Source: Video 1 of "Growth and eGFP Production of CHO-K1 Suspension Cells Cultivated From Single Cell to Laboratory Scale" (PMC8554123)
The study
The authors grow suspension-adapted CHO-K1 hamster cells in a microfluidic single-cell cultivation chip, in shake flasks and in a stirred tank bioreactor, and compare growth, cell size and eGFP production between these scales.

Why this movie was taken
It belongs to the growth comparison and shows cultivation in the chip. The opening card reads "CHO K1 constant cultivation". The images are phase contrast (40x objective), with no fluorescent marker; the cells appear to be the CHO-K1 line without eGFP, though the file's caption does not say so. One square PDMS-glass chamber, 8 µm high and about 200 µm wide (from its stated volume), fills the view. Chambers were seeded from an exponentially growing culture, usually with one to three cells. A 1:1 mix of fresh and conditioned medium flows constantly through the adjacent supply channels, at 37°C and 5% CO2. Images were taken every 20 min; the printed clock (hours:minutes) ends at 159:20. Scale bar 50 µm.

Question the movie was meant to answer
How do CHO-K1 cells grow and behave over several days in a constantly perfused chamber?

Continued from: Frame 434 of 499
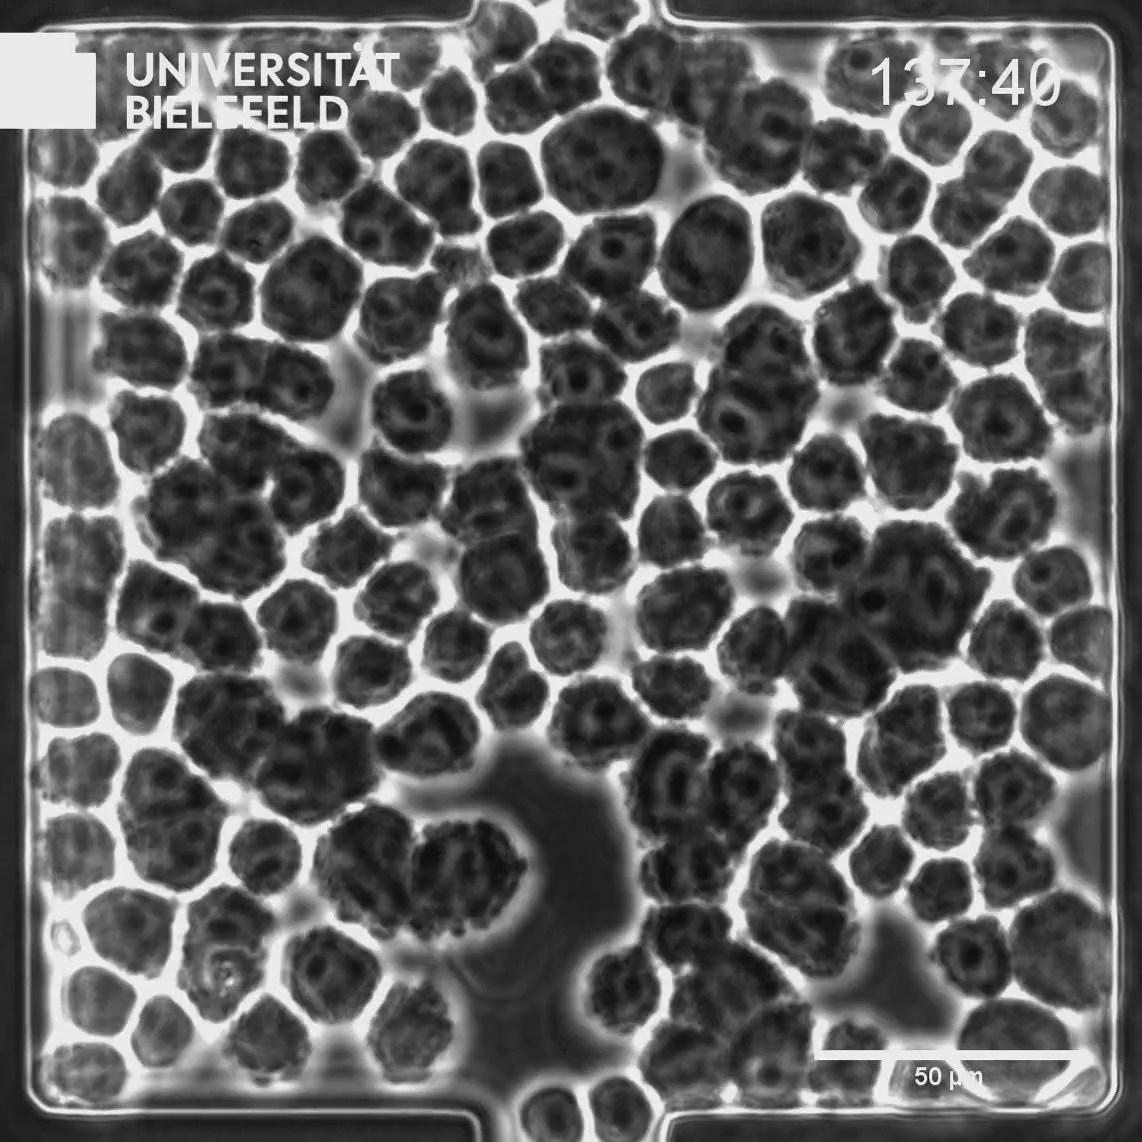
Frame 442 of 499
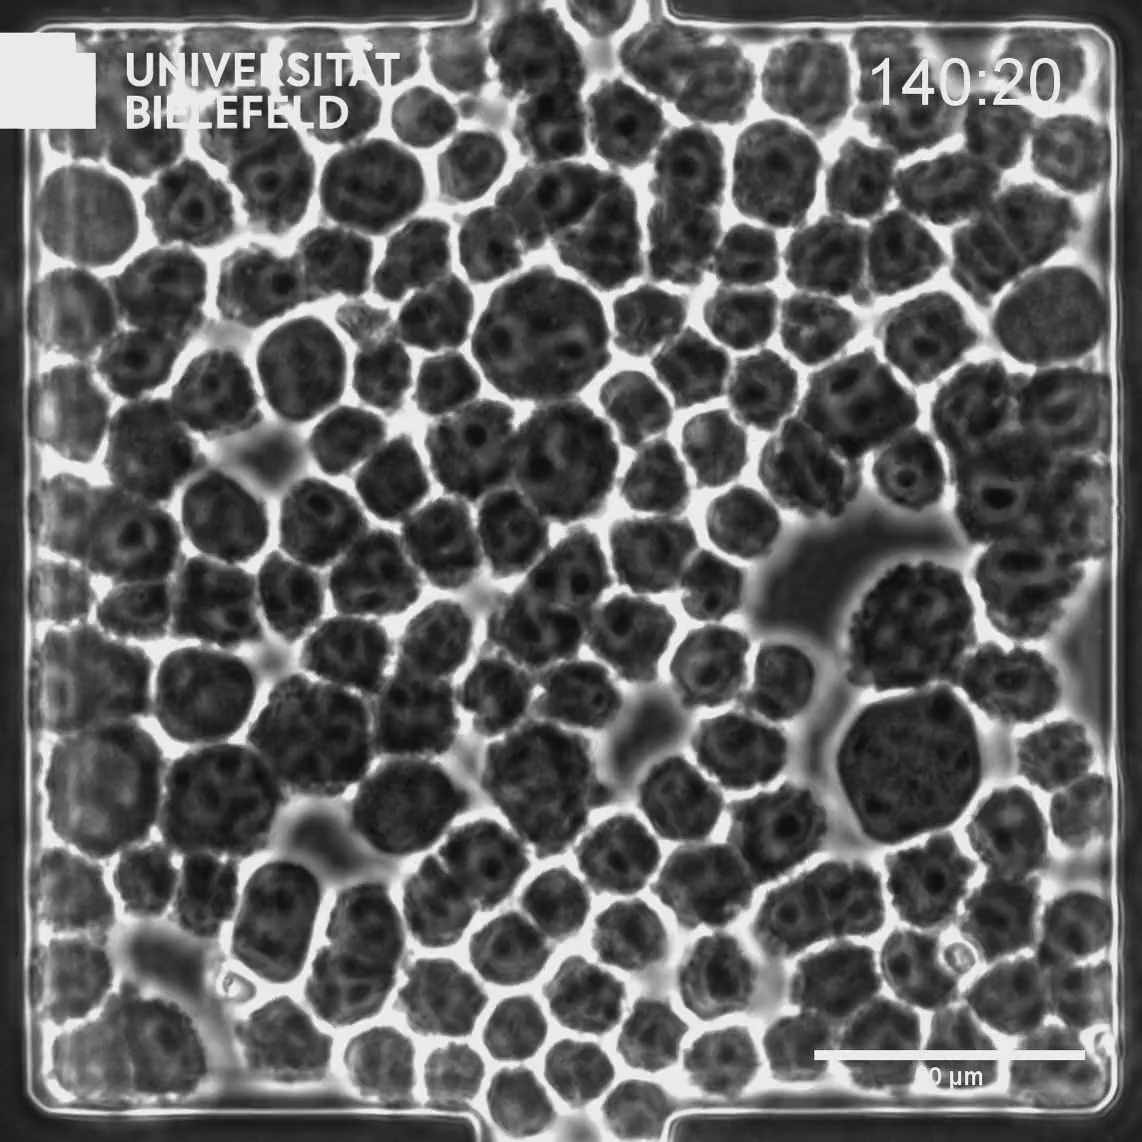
The chamber stays nearly full, at roughly 140 to 150 cells, but the clone is still dividing and includes giant cells that enter mitosis without dividing quickly. Beside the right-hand gap, a cell about 24 µm wide is smooth, with a granular interior. It has probably been rounded since 138:40, so it has stayed undivided for at least 100 min, whereas the early cells here rounded and split within about an hour. Extra chromosomes or the low ceiling could slow spindle assembly; confinement delays mitosis in HeLa cells [PMC3382600].

Ordinary division continues: a smooth cell at 138:40 was probably replaced by two small daughters by 139:00. A capsule-shaped cell at lower left, with dark material toward each end, is probably in anaphase.

Another giant, more than 20 µm wide in the upper centre, holds several nucleus-like areas within one continuous outline, which favours a multinucleate cell over a cluster. A small, bright, shrunken body at the lower opening at 138:40 to 139:00 may be another isolated death. The fixed refractile body near the wall now lies in an open gap, confirming that it is debris. The large lower gap closed while others opened, so the sheet remains mobile.

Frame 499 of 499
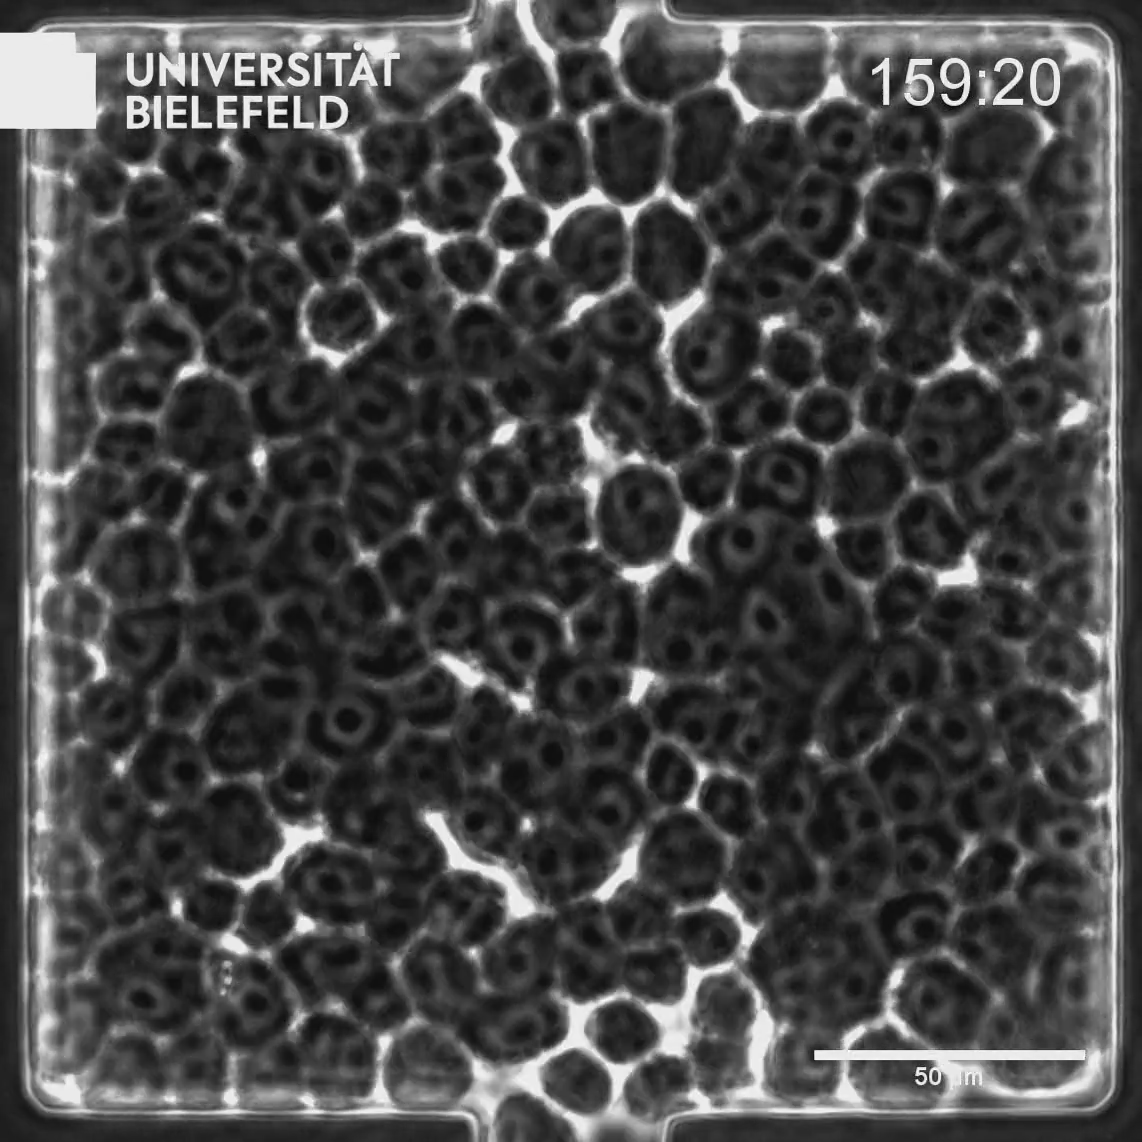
The clone has filled its chamber, changing from a loose, mobile sheet into an almost confluent layer. Open gaps still reached 143:20, had mostly closed by 146:40, and did not reopen widely. Tight packing was then most evident on the right at 153:00 and had spread across most of the floor by 159:20. Division with limited room to leave is the likeliest driver. Cells press into polygons, so the medium-filled spaces that made bright halos shrink to crevices, falling to about half their area after 146 h, and blebs are largely lost. Contact probably restrains blebbing, although softer focus contributes, and some cells may overlap.

I estimate 170 to 200 cells, or seven to eight doublings from one founder. Exchange through the openings prevents a reliable late rate. Glucose shortage is unlikely: a simulation of a similar perfused chamber found none at about 180 cells [PMC9995442].

The rounded giant was replaced by smaller, smooth cells between 140:20 and 140:40, after about 100 min or more in mitosis. Smooth cells about 19 µm wide at 143:20 were gone by 144:00, with small cells in their place, so ordinary division continues too. No widespread lysis is visible, so the chamber ends limited by space before any obvious collapse in viability.

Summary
In this chamber, a suspension-adapted CHO-K1 cell takes up nutrients from perfused medium, grows, rounds for mitosis and divides, while the low ceiling keeps most descendants in one layer. One convincing founder gave two cells by 12:20, four by 30:40, eight by 46:20 and sixteen by 65:00. Divisions within a round spread from one hour to three, then nearly seven, and in the fifth round over more than 10 h.

The clone reached about 46 cells near 94:20 and 85 by 113:00. Interphase cells usually carried blebs, while cells entering mitosis became smooth and round, usually splitting within about an hour early on, as again in the wave at 114:20–115:40. Cells clustered, separated and regrouped, consistent with weak adhesion.

Oversized cells divided from 93 h onward. After about 116 h, the count rose more slowly, to roughly 140 by 132:40. Gaps mostly closed by 146:40. By 159:20, roughly 170 to 200 cells formed an almost confluent layer, with blebs and halos largely lost. Isolated deaths occurred, the first at 102:20, but no widespread lysis.

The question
The movie answers this partly. It clearly shows that an isolated founder can sustain more than six days of proliferation: 73:20, 113:00, 132:40 and 159:20 show sparse clone, loose sheet, crowded sheet and near confluence. Early rounds came 15–18 h apart (12:20–65:00), and a similar pace held until about 94 h. Single-cell doubling times of 14–17 h were reported for CHO-K1 cells in similar chambers [PMC9995442]. Later estimates ranged from 19 to 30 h, and from 132:40 to 137:40 there was no clear gain.

The cause of late slowing is unresolved, but mitosis continued throughout, and cell loss is a strong candidate. In the similar chambers, cells leaving through the openings cut the apparent colony rate to roughly half, while simulated glucose was not limiting at about 180 cells [PMC9995442]. Boundaries also blurred, and nutrients were not measured here. Cells stayed mobile until space closed. One chamber and one founder cannot show how variable founders are or how chip growth compares with flasks.

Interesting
Oversized cells, about 22–25 µm wide, rounded and were replaced by smaller cells near 93, 111, 126, 127 and 140 h. Some stayed rounded for over an hour, and the last for at least 100 min. Many beforehand held several nucleus-like areas. Failed cytokinesis, perhaps promoted by confinement, could produce them; fusion is another possibility, although one persistent large pair proved to be two adhering cells. HeLa cells under 3–7 µm ceilings show delayed mitosis, unequal daughters and divisions into three or more [PMC3382600]. I am moderately sure of multinucleation but not of its origin. DNA and membrane labels, lineage tracking and taller chambers would test this.

Blebbing seems linked to cell cycle and contact: it faded in mitotic cells and early daughters, and again under crowding. Cortical tension probably changes, and blebs may help cells move. I am fairly sure of the mitotic change, less of the contact effect and least of motility. Focus-controlled imaging of actin and myosin, with myosin inhibition and no-flow controls, would separate these.

Early divisions stayed loosely synchronous for about four generations, with a steadily widening spread, suggesting related cells share cycle timing. Synchrony is clear here, but inheritance is a guess; common conditions could contribute. The wave near 115 h may be chance. Comparing relatives with unrelated cells in many chambers, using FUCCI reporters, would test it.

